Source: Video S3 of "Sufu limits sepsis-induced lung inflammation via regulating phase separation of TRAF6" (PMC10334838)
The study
The authors study TRAF6, a signalling protein and E3 ubiquitin ligase acting downstream of Toll-like receptors, and its regulation by the protein Sufu during inflammatory responses to lipopolysaccharide (LPS), in mice, macrophages and cultured human cells.

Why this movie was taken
It is one of two live-imaging movies described together, used to follow TRAF6 in living cells during LPS treatment. The cells are GFP-TRAF6-Blue cells: HEK-Blue hTLR4 cells (HEK-293-derived, expressing human TLR4, MD-2 and CD14) stably expressing GFP-tagged TRAF6. Green is GFP-TRAF6; there is no other marker. LPS (100 ng/mL) was added about 30 min before imaging on a Leica TCS SP8 STED 3X microscope. Single panel; the white arrow marks TRAF6 signal the authors want the viewer to follow. The printed clock runs from 0 to 84 s over 85 frames, about 1 s per frame (the related figure legend says frames every 7.5 s). Scale bar 5 µm.

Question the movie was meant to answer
How does the GFP-TRAF6 signal behave over time in living LPS-treated cells, in particular near the arrow?

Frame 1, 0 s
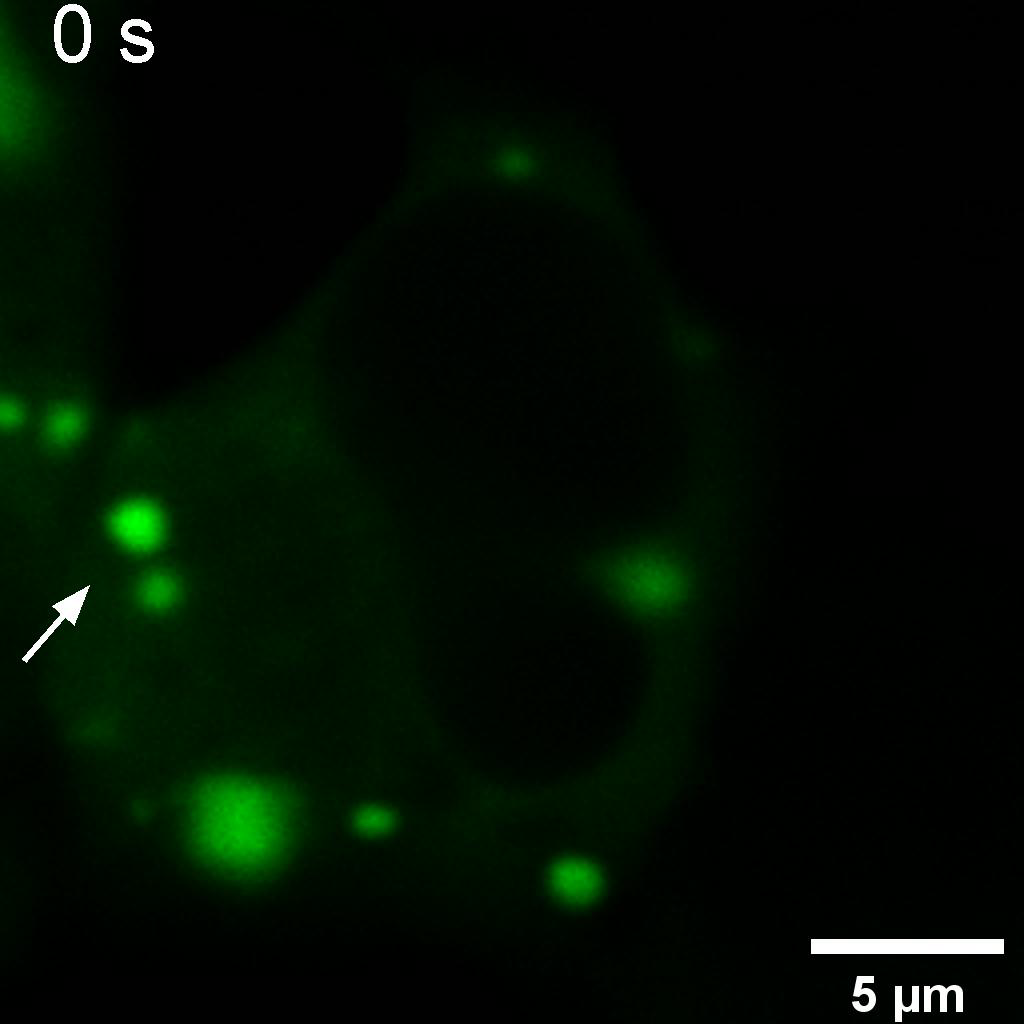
These HEK-293-derived cells carry the LPS receptor complex (TLR4, MD-2 and CD14) and a GFP-tagged copy of TRAF6. In the known pathway, LPS-bound TLR4 recruits MyD88 and IRAK kinases, which engage TRAF6. TRAF6 trimerises through its C-terminal TRAF domain and its RING domain dimerises, so it can build higher-order assemblies that concentrate its ligase activity. It then makes K63-linked ubiquitin chains that recruit TAK1 and IKK complexes, leading to NF-κB activation. The movie asks how such assemblies behave over seconds: whether they stay fixed like solid aggregates, or move, exchange material and merge like liquid condensates.

About 30 min into LPS, TRAF6 is already split between a dilute cytoplasmic pool and concentrated bodies, from about 0.5 to 1.6 µm across with one near 3 µm. Two smooth-walled compartments hold only about a tenth of the cytoplasmic signal and could be large vacuoles. A mottled oval between them and the arrow keeps about 70% of the cytoplasmic level and may be the nucleus, so nuclear exclusion of TRAF6 cannot be read safely without a DNA marker. Beside the arrow, two rounded bodies of unequal brightness lie almost in contact but remain distinct. Their roundness fits surface tension in a liquid-like phase, but one frame cannot rule out TRAF6 on vesicles, overexpression aggregates or p62 bodies, which are known to capture TRAF6 (PMC5340530). Without an untreated cell, LPS cannot be credited with forming them.

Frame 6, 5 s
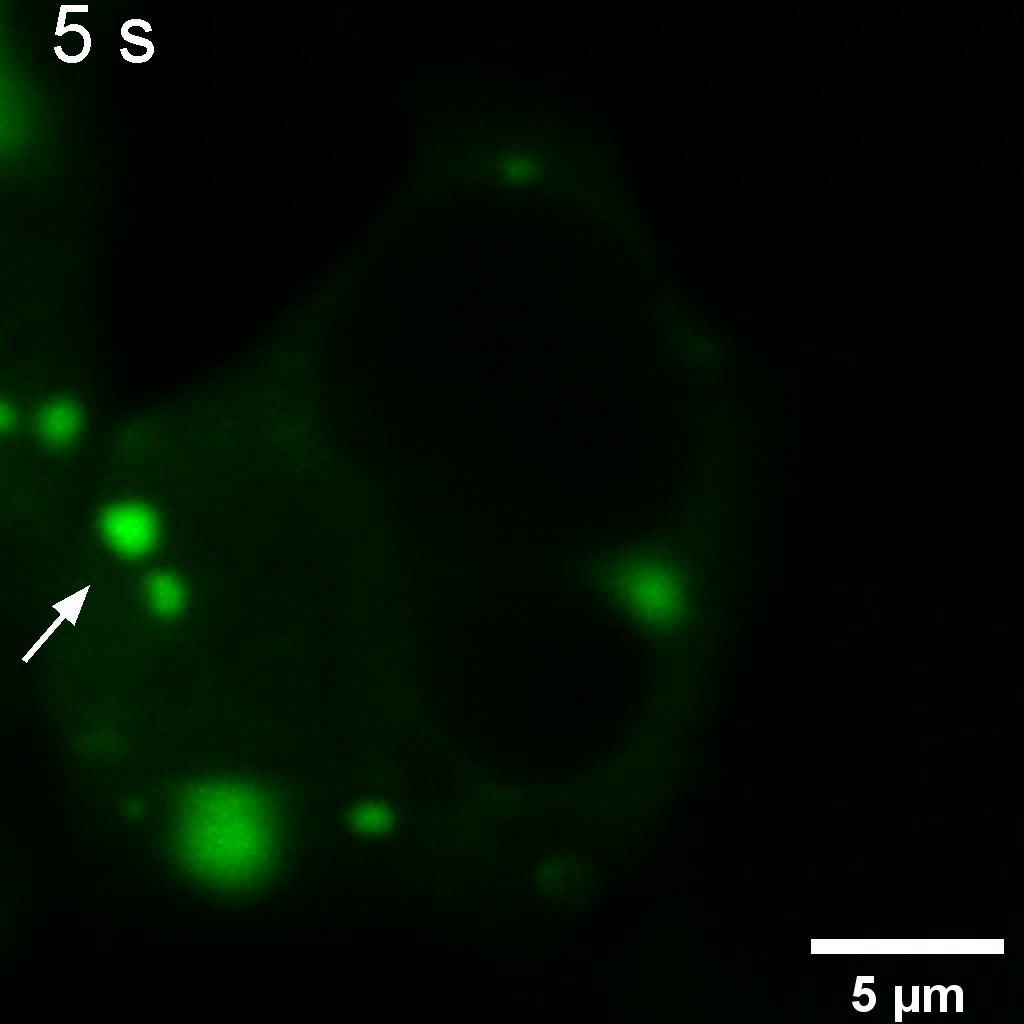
TRAF6 bodies jostle by a few tenths of a micrometre over these 5 s, while one at the cell's lower edge abruptly loses most of its GFP signal between 4 and 5 s. It had been nearly steady until then, and it leaves a faint, slightly lopsided disc of about the same size, a little brighter on the flank facing the cell interior, while its neighbours keep their brightness. Dissolution or deubiquitination would be unlikely to empty a micrometre-sized body this fast while preserving its outline, and drifting out of focus should spread it. Targeted photobleaching is almost certainly the cause: the loss follows exactly five images, with 80 more to come, the layout the authors give for their FRAP (fluorescence recovery) recordings. The TRAF6 is then probably still there but dark, and any returning signal would report exchange with unbleached TRAF6 elsewhere, first of all the cytoplasmic pool.

The pair at the arrow shifts slightly relative to each other but stays separate, about 1.7–2.0 µm between centres, so fusion has not begun. Such small, undirected shifts fit confined diffusion or cytoplasmic jostling.

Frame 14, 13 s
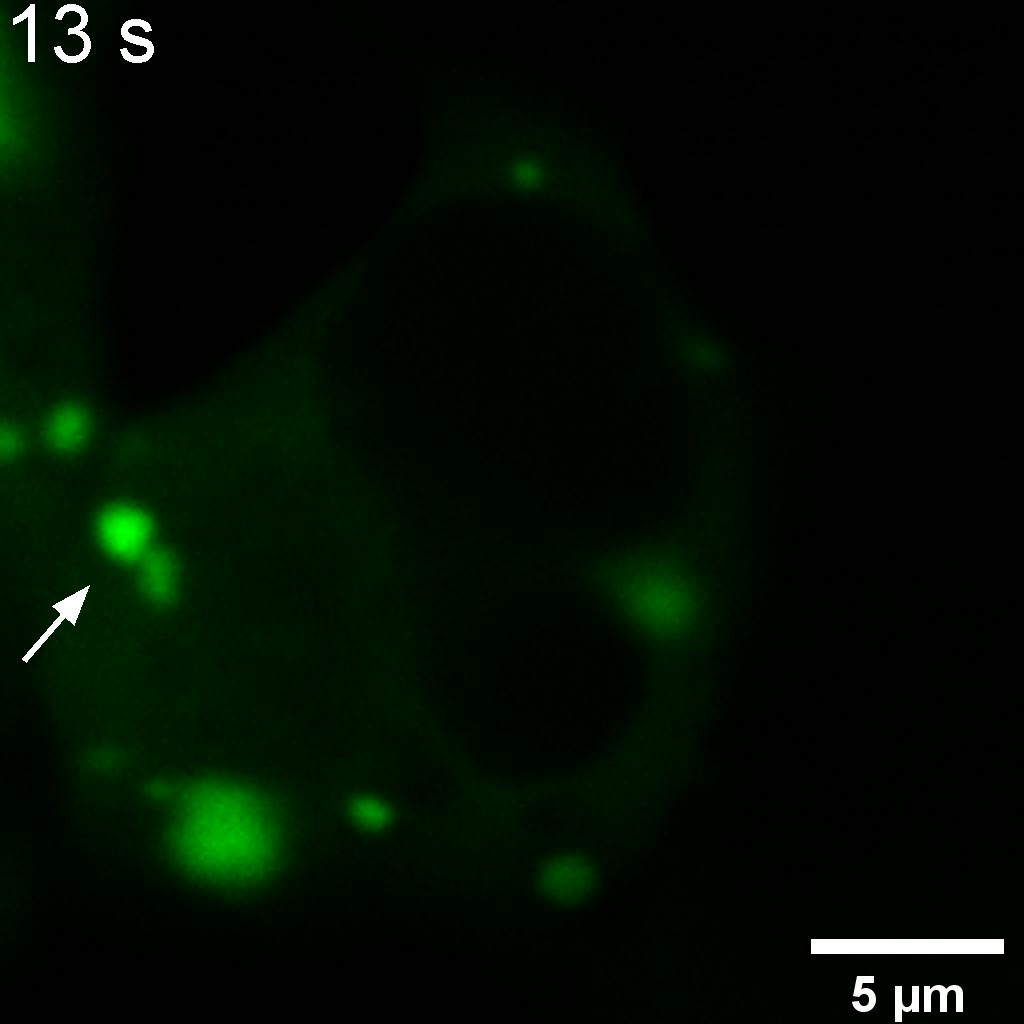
The darkened TRAF6 body at the cell's lower edge is refilling: over about 8 s its faint disc regains roughly 30% of the signal it lost, at the same site and nearly the same size. This strengthens the bleaching interpretation. Unbleached GFP-TRAF6 is probably entering from the cytoplasm and swapping with darkened molecules, so part of the body exchanges within seconds, unlike an inert aggregate. The slightly brighter interior flank at the start fits entry from the cytoplasmic side, though uneven bleaching would look similar.

At the arrow, the smaller body stretches to about 1.5 µm long and dims by about 8 s, then closes on its brighter partner. Their edges touch from about 9 s and their centres come within roughly 1.4–1.5 µm. They have not visibly mixed, since a waist and a brightness step remain. As the smaller body stretches, its peak drops more than its total signal, so much of the dimming is probably material spread over a longer shape. A free droplet should round up, so the lasting elongation suggests pulling or tethering, or two small bodies overlapping. A tiny body also drifts to the edge of the largest one.

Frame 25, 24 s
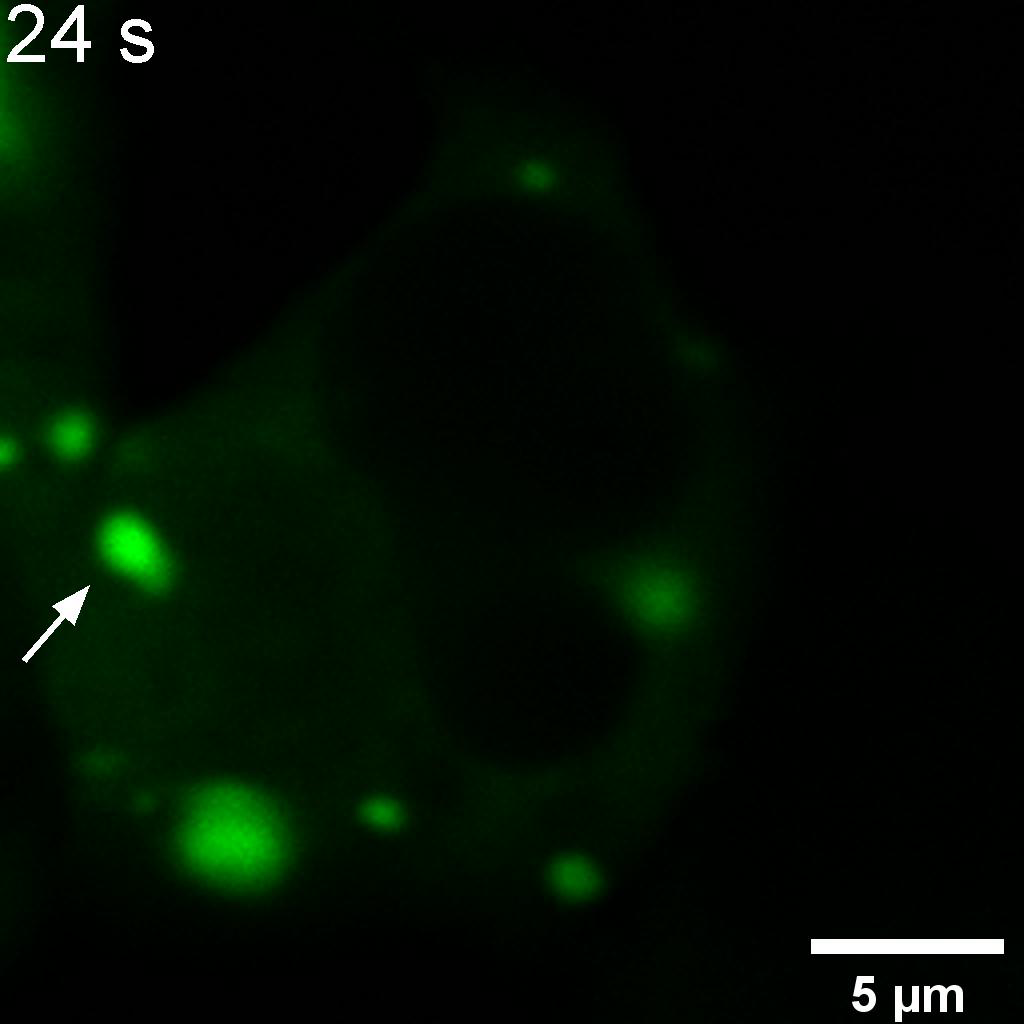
The two TRAF6 bodies at the arrow now appear to coalesce, as liquid-like droplets do. They stay in contact with a visible waist until about 18 s. The smaller one becomes more compact and draws closer, then between 18 and 20 s the waist largely fills. By 24 s they share one continuous outline, roughly 2.5 µm long, with a bright end tapering into a dimmer tail. Their combined GFP signal stays the same through the join, to within a few per cent, so TRAF6 is being rearranged rather than lost. Once a bridge forms, surface tension would probably widen it while TRAF6 redistributes across it. The remaining taper means rounding is incomplete, so the material is probably viscous or still restrained. One body sliding over the other within the optical section could look similar; rounding into a single larger body would argue against that.

The tiny body beside the largest one separates slightly rather than merging, so close approach alone does not ensure fusion, or they lay at different depths. The bleached body climbs from about 30% to just over 50% of its lost signal, so TRAF6 exchange is continuing steadily, though more slowly than at first.

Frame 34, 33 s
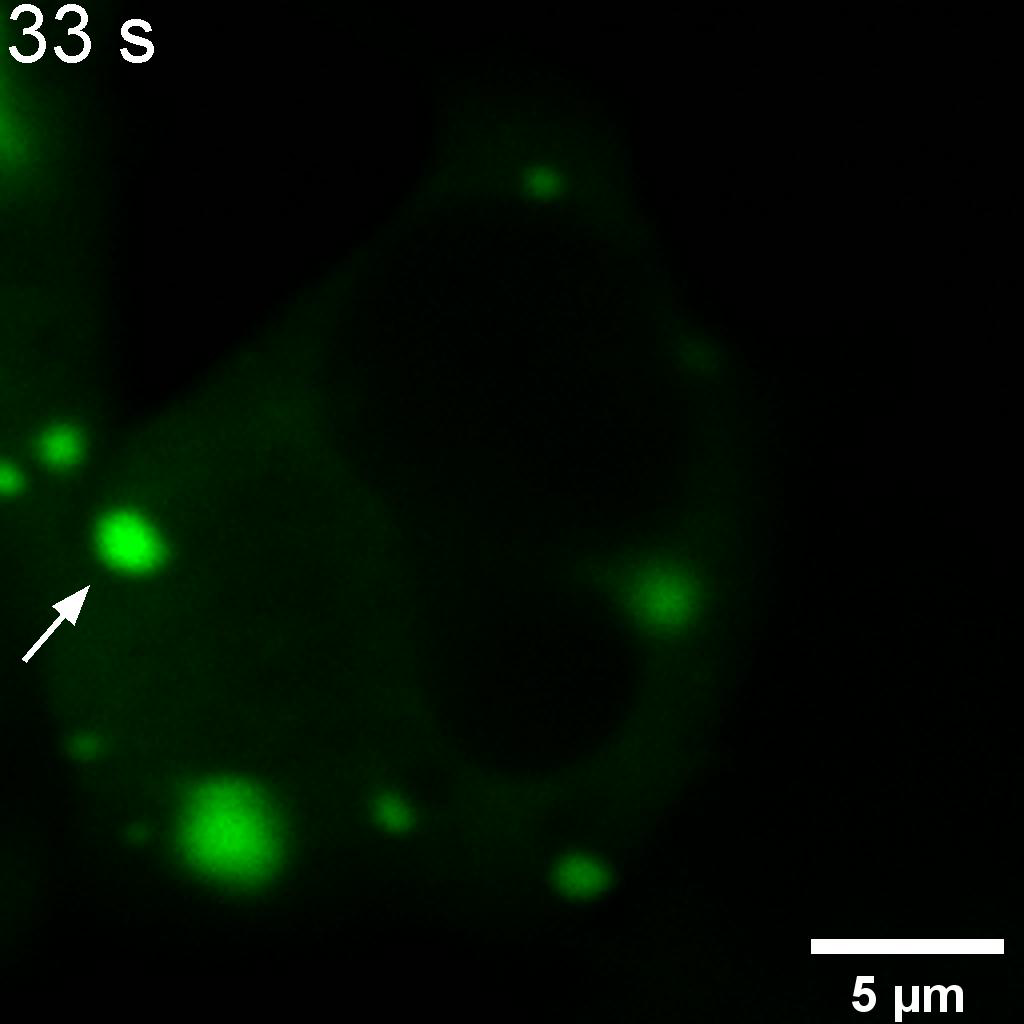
The joined TRAF6 bodies at the arrow relax toward a single rounded droplet. The dimmer tail shortens steadily and is drawn into the brighter end, so the combined length falls from about 2.5 to 2.1 µm by 33 s, leaving a slightly oval body with no waist or clear brightness step. Surface tension probably drives this by reducing exposed interface while TRAF6 flows and mixes inside. The droplet keeps its total GFP signal as it shortens, which makes a remnant slipping out of the optical section unlikely. This strengthens the coalescence reading and argues against rigid aggregates or vesicles merely docked together.

Reshaping over roughly 10–15 s after the waist filled suggests a viscous liquid, perhaps slowed by internal TRAF6 crosslinks or surrounding cytoplasm. Nothing here shows whether fusion changes ubiquitin ligase activity.

Nearby, two other TRAF6 bodies drift to about 1.5 µm between centres but stay distinct. The bleached body goes on refilling, from just over 50% to about 60% of its lost signal. Its recovery is slowing but has not levelled off.

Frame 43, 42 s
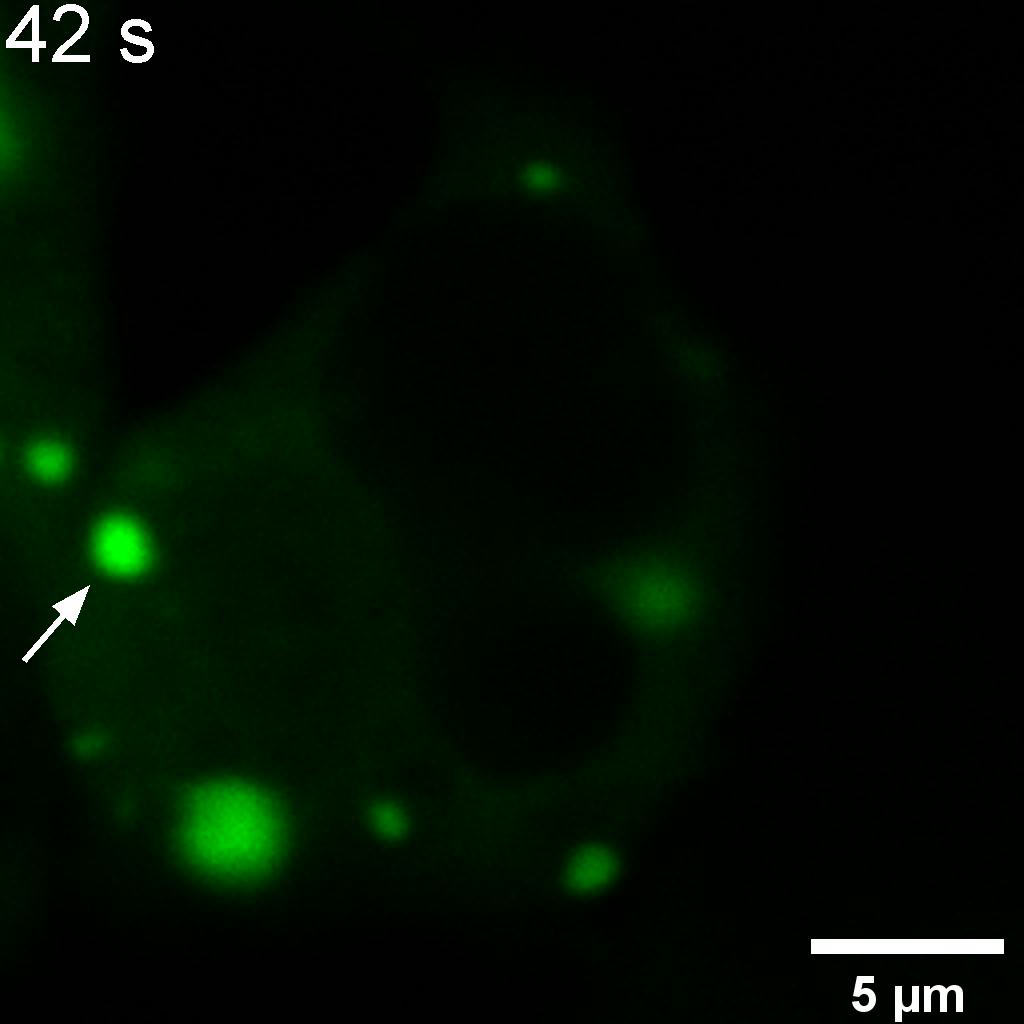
The joined TRAF6 body at the arrow relaxes into a near-round droplet. Its last bulge is absorbed between 33 and about 36 s, shrinking the long axis from roughly 2.1 to 1.9 µm, and it then stays compact through 42 s, about a tenth longer than wide, without splitting again. Surface tension has probably brought it close to its lowest-energy shape, about 16 s after the waist filled. Its diameter, about 1.8 µm, is what volume conservation predicts for spheres of 1.6 and 1.1 µm combining. That favours coalescence over two bodies sliding past each other, although a single optical section cannot measure volume directly.

The nearby pair briefly draws to within about 1.3 µm around 38 s, then moves apart again as one leaves the field, so close approach does not guarantee fusion. TRAF6 bodies elsewhere shift and tilt slightly. The body wedged between the two dark compartments becomes dimmer and more diffuse, which could be loss of TRAF6 but more probably reflects drift out of focus. The bleached body gains only a little more signal, reaching nearly two-thirds of what it lost.

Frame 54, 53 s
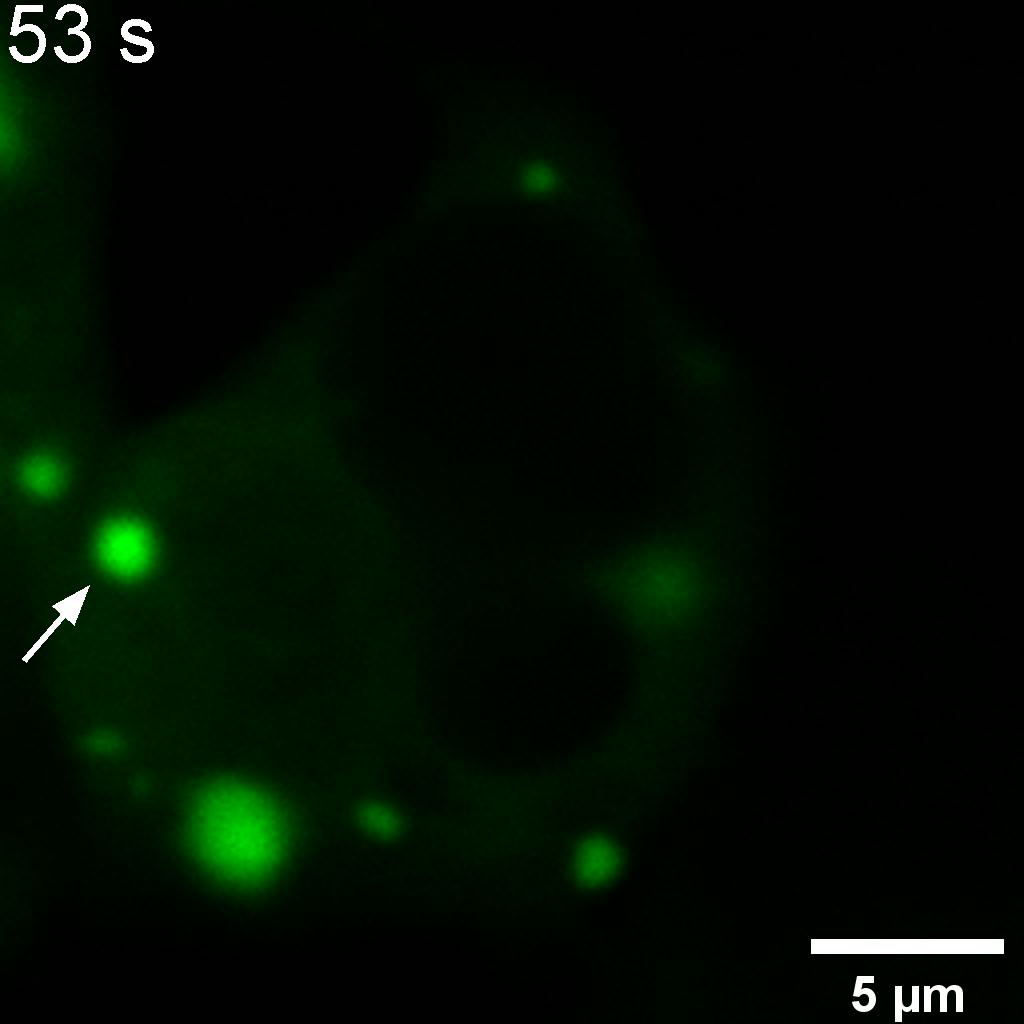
The merged TRAF6 body at the arrow behaves as a relaxed droplet. It remains a single body about 1.8 µm across, loses its slight residual ovalness by about 50 s and is still round at 53 s, with no splitting or regrowing tail. Roundness is what surface tension would maintain in a liquid-like condensate, and is hard to explain by two solid particles overlapping.

The smaller TRAF6 bodies are less ideal: the faint one at the cell's left margin flattens to a short streak around 48–51 s, and the one beside the largest body stays elongated. Tethering, cytoplasmic forces or movement during scanning could deform them, so liquid behaviour at the arrow need not apply to every body. The nearest neighbour drifts but stays about 2.6–3 µm from the merged droplet. A dim seam runs between them, so the neighbour probably belongs to the adjacent cell, where membranes would prevent fusion.

The bleached body keeps refilling slowly, reaching about 70% of its lost signal, so most of its TRAF6 is exchangeable over tens of seconds. The body between the dark compartments remains diffuse and dims further, still probably from focus drift.

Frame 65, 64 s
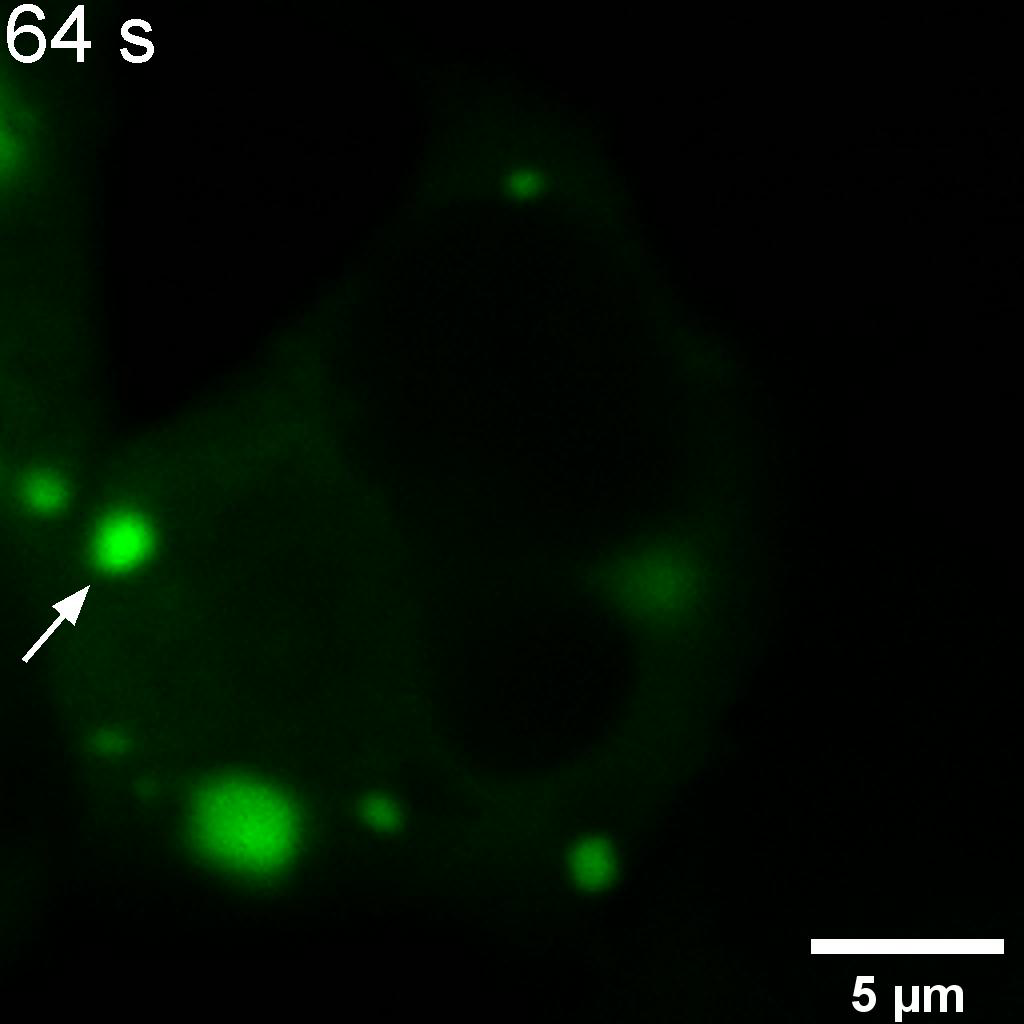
The merged TRAF6 body at the arrow remains a single droplet but does not hold a perfect circle. It becomes slightly oval by about 57–58 s and is still mildly so at 64 s, nearly a fifth longer than wide at most, with no waist, brightness step or splitting. The new long axis lies across the old line of fusion, so this is not the tail returning. Cytoplasmic flow or tethering is probably deforming a soft body, although movement during scanning could contribute. The roundness I noted at 53 s was therefore temporary, while the merger itself persists, now more than 40 s after the waist filled.

The largest TRAF6 body changes from slightly tall to slightly broad as it shifts by about 0.3 µm. Its long axis swings by about 30° while its proportions barely change, so rotation of an irregular body explains this at least as well as deformation of a compliant condensate.

The nearest neighbour, probably in the adjacent cell, drifts from nearly 3 to about 2.4 µm from the merged droplet and stays separate. A second body shows close beside that neighbour from about 55 to 62 s, then is gone again without any swelling or brightening of the neighbour. The bleached body edges up to just over three-quarters of its lost signal.

